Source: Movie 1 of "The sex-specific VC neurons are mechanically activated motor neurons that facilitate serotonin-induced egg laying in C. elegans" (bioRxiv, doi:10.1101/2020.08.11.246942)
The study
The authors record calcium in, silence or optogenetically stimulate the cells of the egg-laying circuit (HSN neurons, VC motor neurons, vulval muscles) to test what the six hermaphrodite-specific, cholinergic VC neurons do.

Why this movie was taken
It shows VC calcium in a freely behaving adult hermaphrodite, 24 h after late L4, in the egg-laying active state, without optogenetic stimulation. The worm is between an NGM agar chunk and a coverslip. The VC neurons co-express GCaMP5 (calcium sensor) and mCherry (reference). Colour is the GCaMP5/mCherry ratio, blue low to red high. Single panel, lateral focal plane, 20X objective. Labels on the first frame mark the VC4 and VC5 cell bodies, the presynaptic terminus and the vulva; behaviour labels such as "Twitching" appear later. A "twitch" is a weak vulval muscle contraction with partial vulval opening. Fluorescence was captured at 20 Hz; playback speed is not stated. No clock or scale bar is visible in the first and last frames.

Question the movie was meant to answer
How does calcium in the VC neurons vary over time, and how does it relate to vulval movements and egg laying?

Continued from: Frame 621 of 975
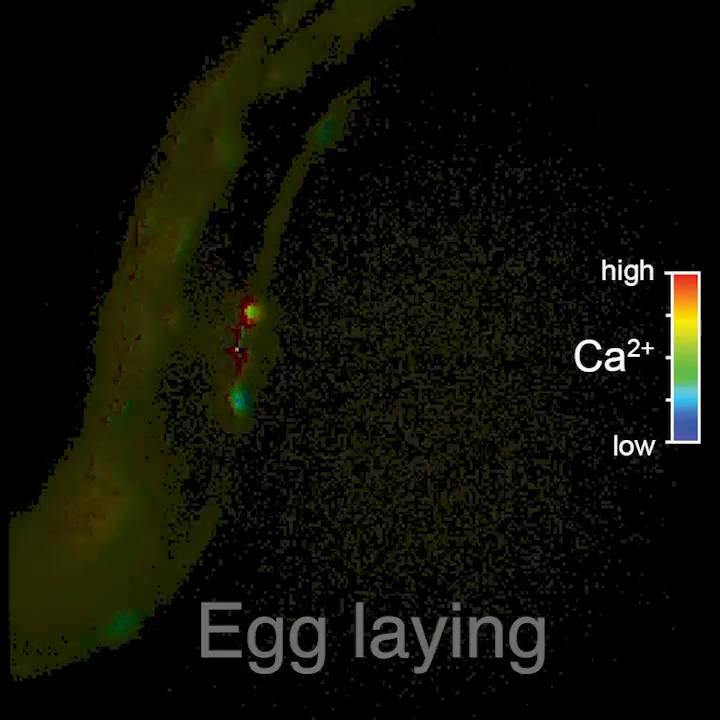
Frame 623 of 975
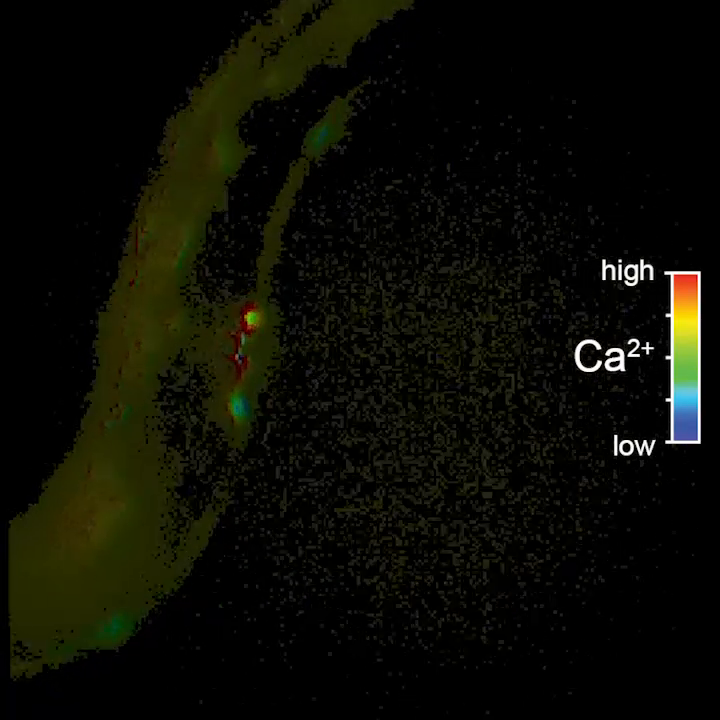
VC5 is essentially unchanged over these two frames, still partway through recovery from the second egg-laying transient. Its soma stays just above the middle of the scale, and its presynaptic branches remain mostly high, with a few low specks that probably reflect channel misalignment in thin, moving processes. VC4 stays at its even low-middle level, and VC3 and VC6 show no transient. The interval is too short for slow calcium clearance and GCaMP5 decay to show clearly.

The egg-laying label disappears, but no abrupt mechanical or calcium event accompanies it. All three stretches of ventral cord keep nearly the same length while the cells shift together, as expected from the worm's movement rather than a new vulval contraction. The annotation's end therefore does not mark the moment VC5 shuts off. The residual signal could be slow decay or continuing weak synaptic activity, which these frames cannot distinguish.

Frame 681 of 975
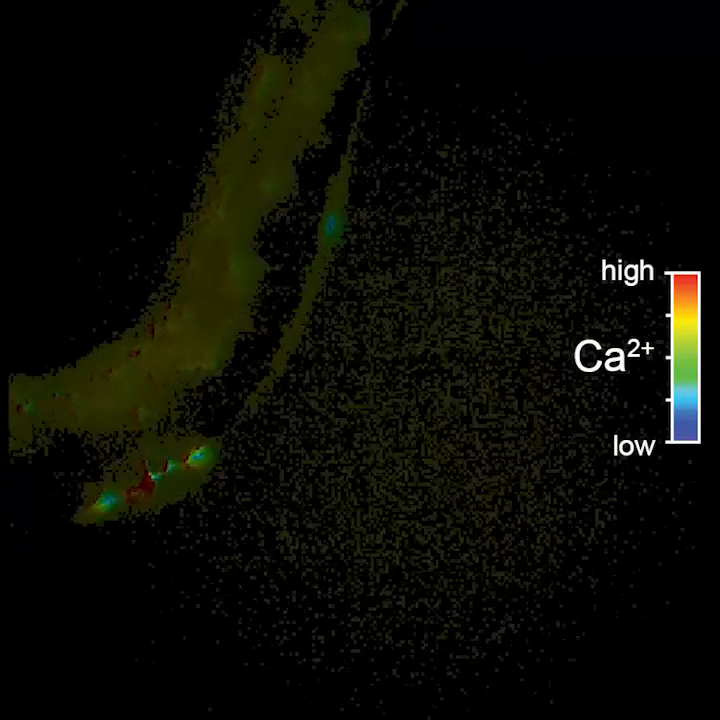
VC5 continues to recover from its second egg-laying transient, its soma calcium falling smoothly from just above the middle of the scale to low-middle values as a dorsal bend reaches the vulva. VC4 holds an even low-middle ratio, so the two flanking somata end at about the same level, with VC4 above where it stood before the second egg laying. The presynaptic branches keep high signal closest to VC4 while low and middle spots spread along the part nearer VC5. Synaptic calcium may therefore be clearing unevenly, perhaps because branches of VC4 stay active, though channel misalignment in such thin, rotating processes could give a similar pattern. VC6 shows no transient, nor does VC3 until it leaves view.

The ventral cord lengthens by about 15% between VC4 and VC5, mostly early, while VC5–VC6 lengthens steadily by about a third. This order fits body-wall muscle relaxation travelling tailward, with any residual vulval relaxation hidden in the first part. As after the first egg-laying event, stretch of this size restarts nothing in VC5, so locomotor stretch looks insufficient as a trigger, although the neuron may still be refractory and vulval opening could strain it differently.

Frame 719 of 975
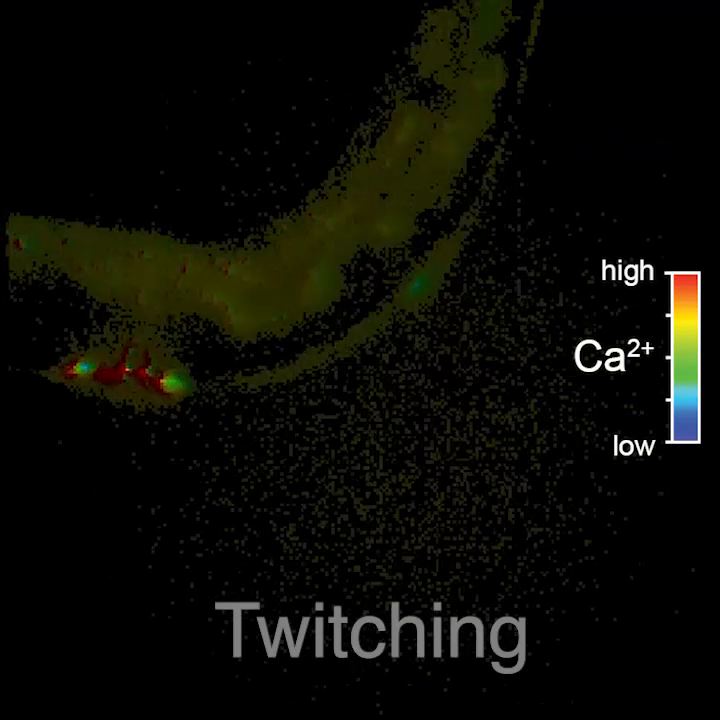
VC5 is becoming active again before it has fully recovered, as its synaptic activity renews and the twitch annotation appears. The presynaptic branches are fullest nearest VC4, then the high ratio spreads into a nearly continuous signal toward VC5. The VC5 soma stays low-middle until late, then rises fairly quickly to around the middle of the scale, core included, so misalignment is an unlikely explanation. VC4's soma drifts up slightly from its low-middle level as a high outer edge grows, which may be the start of a response or only misalignment. VC6 shows no transient.

The VC4–VC5 stretch shortens steadily by a little over a tenth, while VC5–VC6 spacing barely changes. Weak vulval muscle contraction would fit, but so would the next ventral bend arriving as the dorsal bend moves tailward. The branches nearest VC4 are high before the shortening begins, whereas those near VC5 fill partway through it, so synaptic drive and feedback both remain possible. Activity spreads only once the stretch has passed its maximum, as at the start of the first twitch. VC5's restart also weakens my suggestion that refractoriness kept it quiet during the preceding stretch.

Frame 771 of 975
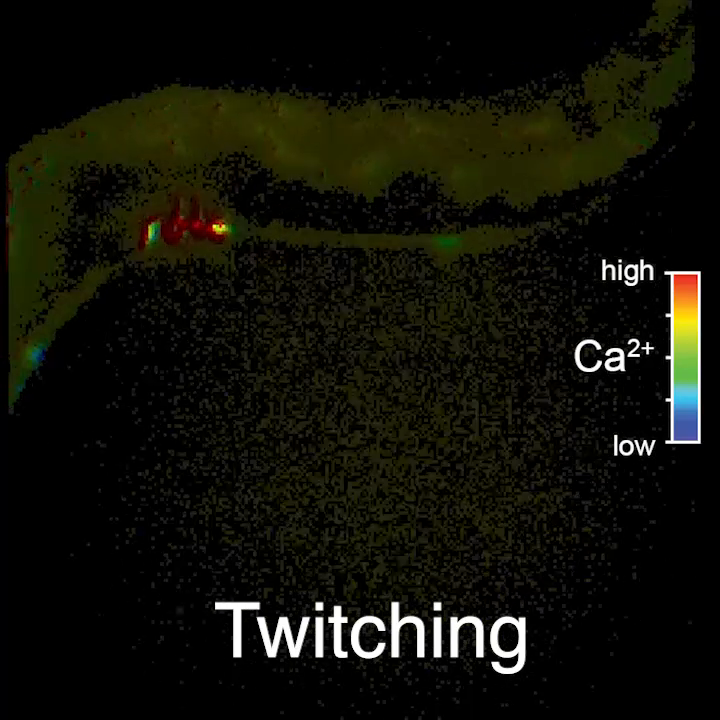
VC5's synaptic activity now spreads fully into its soma during the annotated twitch, while a ventral bend reaches the vulva. The soma climbs early from around the middle of the scale to upper-middle values and edges higher late, as its presynaptic branches stay almost continuously high. VC4's soma also averages higher than in the preceding quiet interval, so it probably takes part, though its high outer edge shows that misalignment contributes. VC6 and the returning VC3 show no matching transient.

VC4 and VC5 draw together by about a quarter, fastest midway, whereas VC5–VC6 shortens by roughly 15%, mostly late. That order fits the bend travelling tailward and can account for the shortening, although vulval muscle contraction may add to it as the branches bunch and stand more upright. There is no abrupt widening or snap like those in the two egg-laying events. Because the branches were high beforehand, VC5 acetylcholine could be reinforcing the contraction, and the soma's rise alongside shortening also allows feedback. As in the first twitch, strong VC5 activity accompanies a weak event, so it does not by itself mark egg release.

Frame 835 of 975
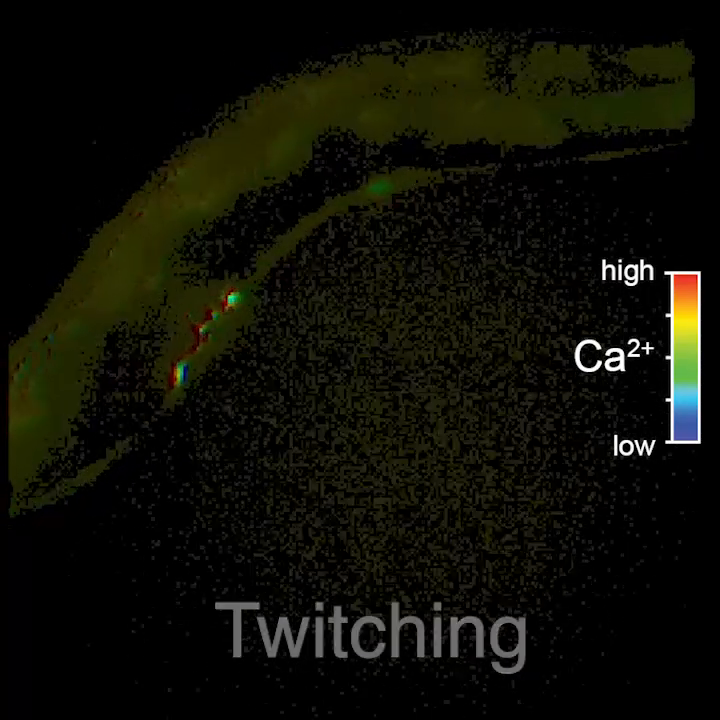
VC5 is now recovering from its second annotated twitch as the ventral bend passes tailward and the vulval region lengthens. Its soma holds near upper-middle values at first, then falls steadily to low-middle, while the presynaptic branches straighten and thin but stay mostly high, with middle spots appearing late. The soma thus drops down the scale first again, as after both egg-laying events and the first twitch, although saturation at the terminus hides its early decline. VC4's average peaks a little after VC5's and then eases, so a real, delayed VC4 transient is likely, with its opposed high and low sides added by channel misalignment. VC6 shows no transient, nor does VC3 before it leaves view.

VC3–VC4 lengthens first, by more than a third, then VC4–VC5 lengthens by a similar fraction, faster once the soma begins to fall, while VC5–VC6 shortens by about a fifth and levels off. The passing bend can explain all of this. Waning synaptic drive or lost contraction feedback could each end VC5's activity. The label fades before the terminus recovers, partly because GCaMP5 decays slowly.

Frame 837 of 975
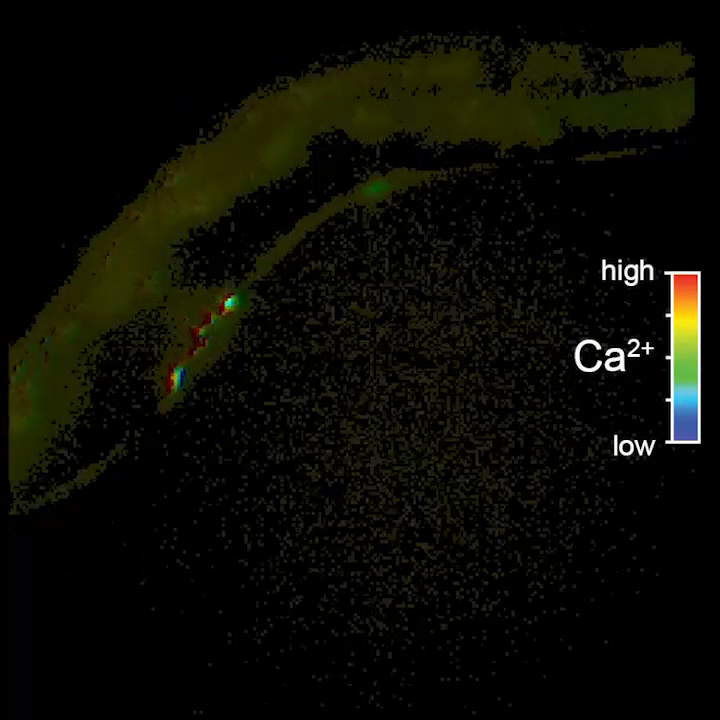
VC5 shows no resolvable change over these two frames and remains partway through recovery from the second twitch. Its soma is still at low-middle values and its presynaptic branches mostly high with a few middle spots, because calcium clearance and GCaMP5 decay are slow compared with this interval. VC6 shows no transient. VC4's opposed high and low sides persist from channel misalignment, while its average stays higher than during the first twitch.

The twitching label disappears without a matching calcium or mechanical step. VC4–VC5 and VC5–VC6 spacing change by only a few percent at most, while the cells shift together toward the VC4 side, as expected from continued forward crawling. As after the second egg-laying event, the annotation's end does not mark the moment VC5 shuts off. Whether its terminus is still weakly active or only holding residual signal remains open.

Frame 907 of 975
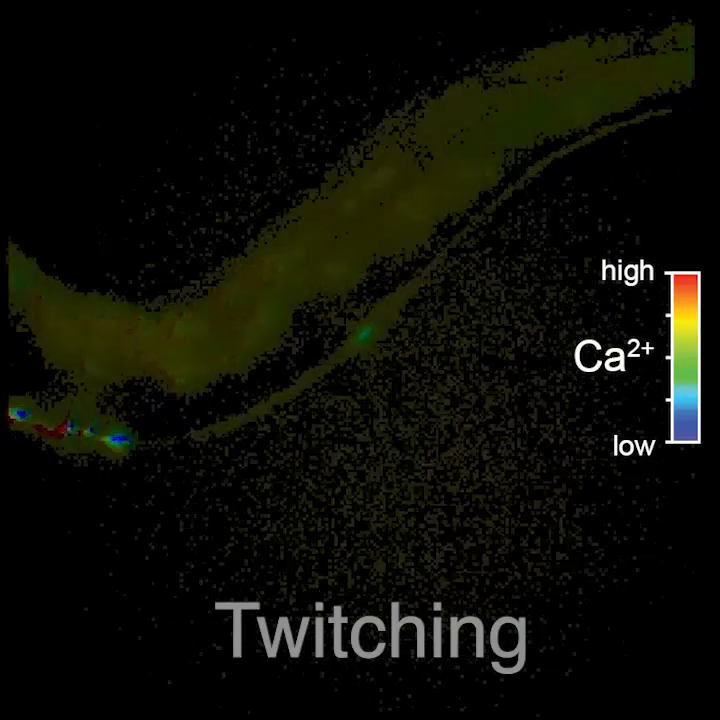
VC5 completes its somatic recovery from the second twitch, its soma calcium falling steadily from low-middle values to near the bottom of the scale, which it had not reached since just before the first twitch. The presynaptic branches lag again: high signal breaks into spots with low ones between them, so part of what I called mostly high there was probably residual signal clearing. VC4 falls too, later than VC5, from above the middle toward low-middle values before it leaves view for a time; this slow decline supports a real VC4 response in the second twitch, with misalignment adding its opposed sides. VC6 shows no transient.

A dorsal bend reaches the vulva, lengthening VC5–VC6 by nearly half, while VC4–VC5 gains about a tenth early and then holds. Even this large locomotor stretch restarts no VC5 soma transient.

As a third twitching label fades in near maximal stretch, the branches nearest VC4 look more continuously high, perhaps renewed synaptic activity as before the second twitch, though that part of the branches was partly out of view just beforehand. Local contraction is not resolved, so a twitch may be starting with VC5's soma at rest.

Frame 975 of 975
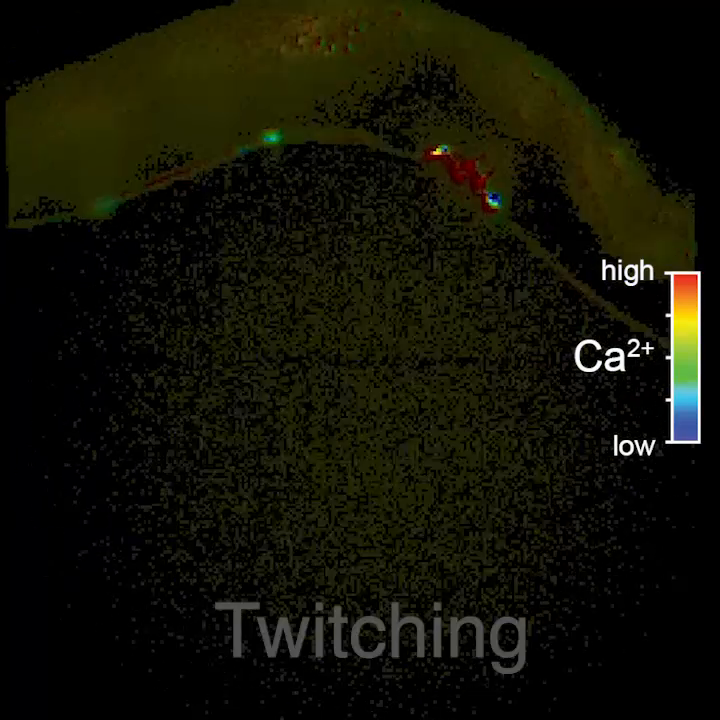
The vulval synapses become strongly active during this third annotated twitch, but now VC4's soma probably joins while VC5's barely does. Calcium spreads from the patches nearest VC4 into a continuous high signal along the branches, before most of the local shortening. This supports synaptic drive, without excluding feedback from subtle early contraction. VC4's soma climbs steadily from low-middle to upper values. Channel misalignment shows as opposed edges in both neurons, yet VC4's average ends far above VC5's, so misalignment alone is unlikely to explain it. VC5's soma rises to around the middle at most and ends with a low core beside a high edge. The branches may therefore owe much of their signal here to VC4, and which soma is recruited is not fixed from event to event.

VC4 and VC5 draw nearly 30% closer, while VC3–VC4 shortens less and levels off and VC5–VC6 holds steady while VC6 remains in view. The ventral bend is travelling tailward toward the vulva and can explain this smooth shortening, with contraction perhaps adding to it; the branches bunch as acetylcholine may be reinforcing the twitch. Such shortening alone evidently does not trigger a full VC5 soma transient.

VC3 and a probable VC2 show no transient. The label fades with the synapses still high, leaving their recovery unseen.

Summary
The VC4 and VC5 neurons flank the vulva and, from other work, release acetylcholine onto the vm2 vulval muscles. In this active state, calcium rises at their vulval synapses once per body bend. The first egg-laying rise takes about four frames (about 81–85), the VC5 soma follows by about frame 97, and it returns to baseline by about frame 300. The first twitch (about 325–449), second egg laying (about 487–621) and second twitch (about 719–835) bring further strong terminus and VC5 soma transients. In the third twitch (about 901–975) the terminus rises strongly but the VC5 soma only weakly.

VC4's soma is low in the first two events. It rises evenly to middle values in the second egg laying and stays above its earlier level, then probably takes part in the second and, more strongly, the third twitch, where misalignment blurs it. VC3 and VC6 show no event-locked transient. I called the branches VC5's, but VC4 processes probably intermingle there. Ventral bends travel tailward past the vulva and explain most of the slow VC4–VC5 shortening.

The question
The movie answers this largely. VC calcium varies as repeated transients concentrated at the vulval synapses, and all five annotated events include one. Strong activity therefore does not by itself distinguish egg release from a twitch. What does differ is movement: only the two egg-laying events contain an abrupt VC4–VC5 displacement and recoil (frames 95–99 and 539–541), each close to VC5's calcium peak. These are probably vulval opening and closing around an egg, though no egg is resolved. In other work VC calcium peaks about 0.1 s before release and every release has a VC transient [PMC5142809].

Synaptic calcium clearly precedes resolved movement in the first egg laying; residual signal blurs the second. In the twitches, the branches begin to rise near maximal stretch or early in the shortening, so a subtle contraction could still excite VC through feedback. In the study's companion recordings, stimulating the vulval muscles raises VC calcium, and stimulating VC raises muscle calcium and causes twitches but no egg laying. Both directions are therefore possible, and this movie alone shows association, not causation.

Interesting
Recruitment seems to shift from VC5 toward VC4 across the recording. The first rise starts on the VC5 side of the terminus, whereas the third twitch starts on the VC4 side with VC4's soma higher than VC5's. Their inputs or excitability may change during a bout. I am fairly confident of the VC4 rise in the second egg laying, though defocus may enlarge it, and moderately confident later. Simultaneous-channel imaging with single-cell labelling in many animals would test it.

Synaptic calcium leads the VC5 soma, stays higher on the scale for longer, and can rise with little VC5 soma signal. The terminus may be a semi-independent compartment, but in the third twitch VC4 may supply the branch signal, and saturation and slow GCaMP5 decay could exaggerate the lag. My confidence is low to moderate. Presynaptic sensors in one VC neuron at a time would test it.

Timing follows the bend. Activity starts or renews near, or soon after, greatest stretch of the vulval region, while lengthening evokes no soma transient. VC5 peaks before full ventral contraction in the egg-laying events but close to it in the first two twitches. Other work reports the same ordering, with egg-laying transients about 45° earlier in the bend than those without release [PMC5142809]. Locomotor phase may gate VC and perhaps whether an egg is released. Confidence is moderate, with few cycles here; phase analysis over many bends, and imaging during immobilization or vulval muscle silencing, would separate gating from feedback.

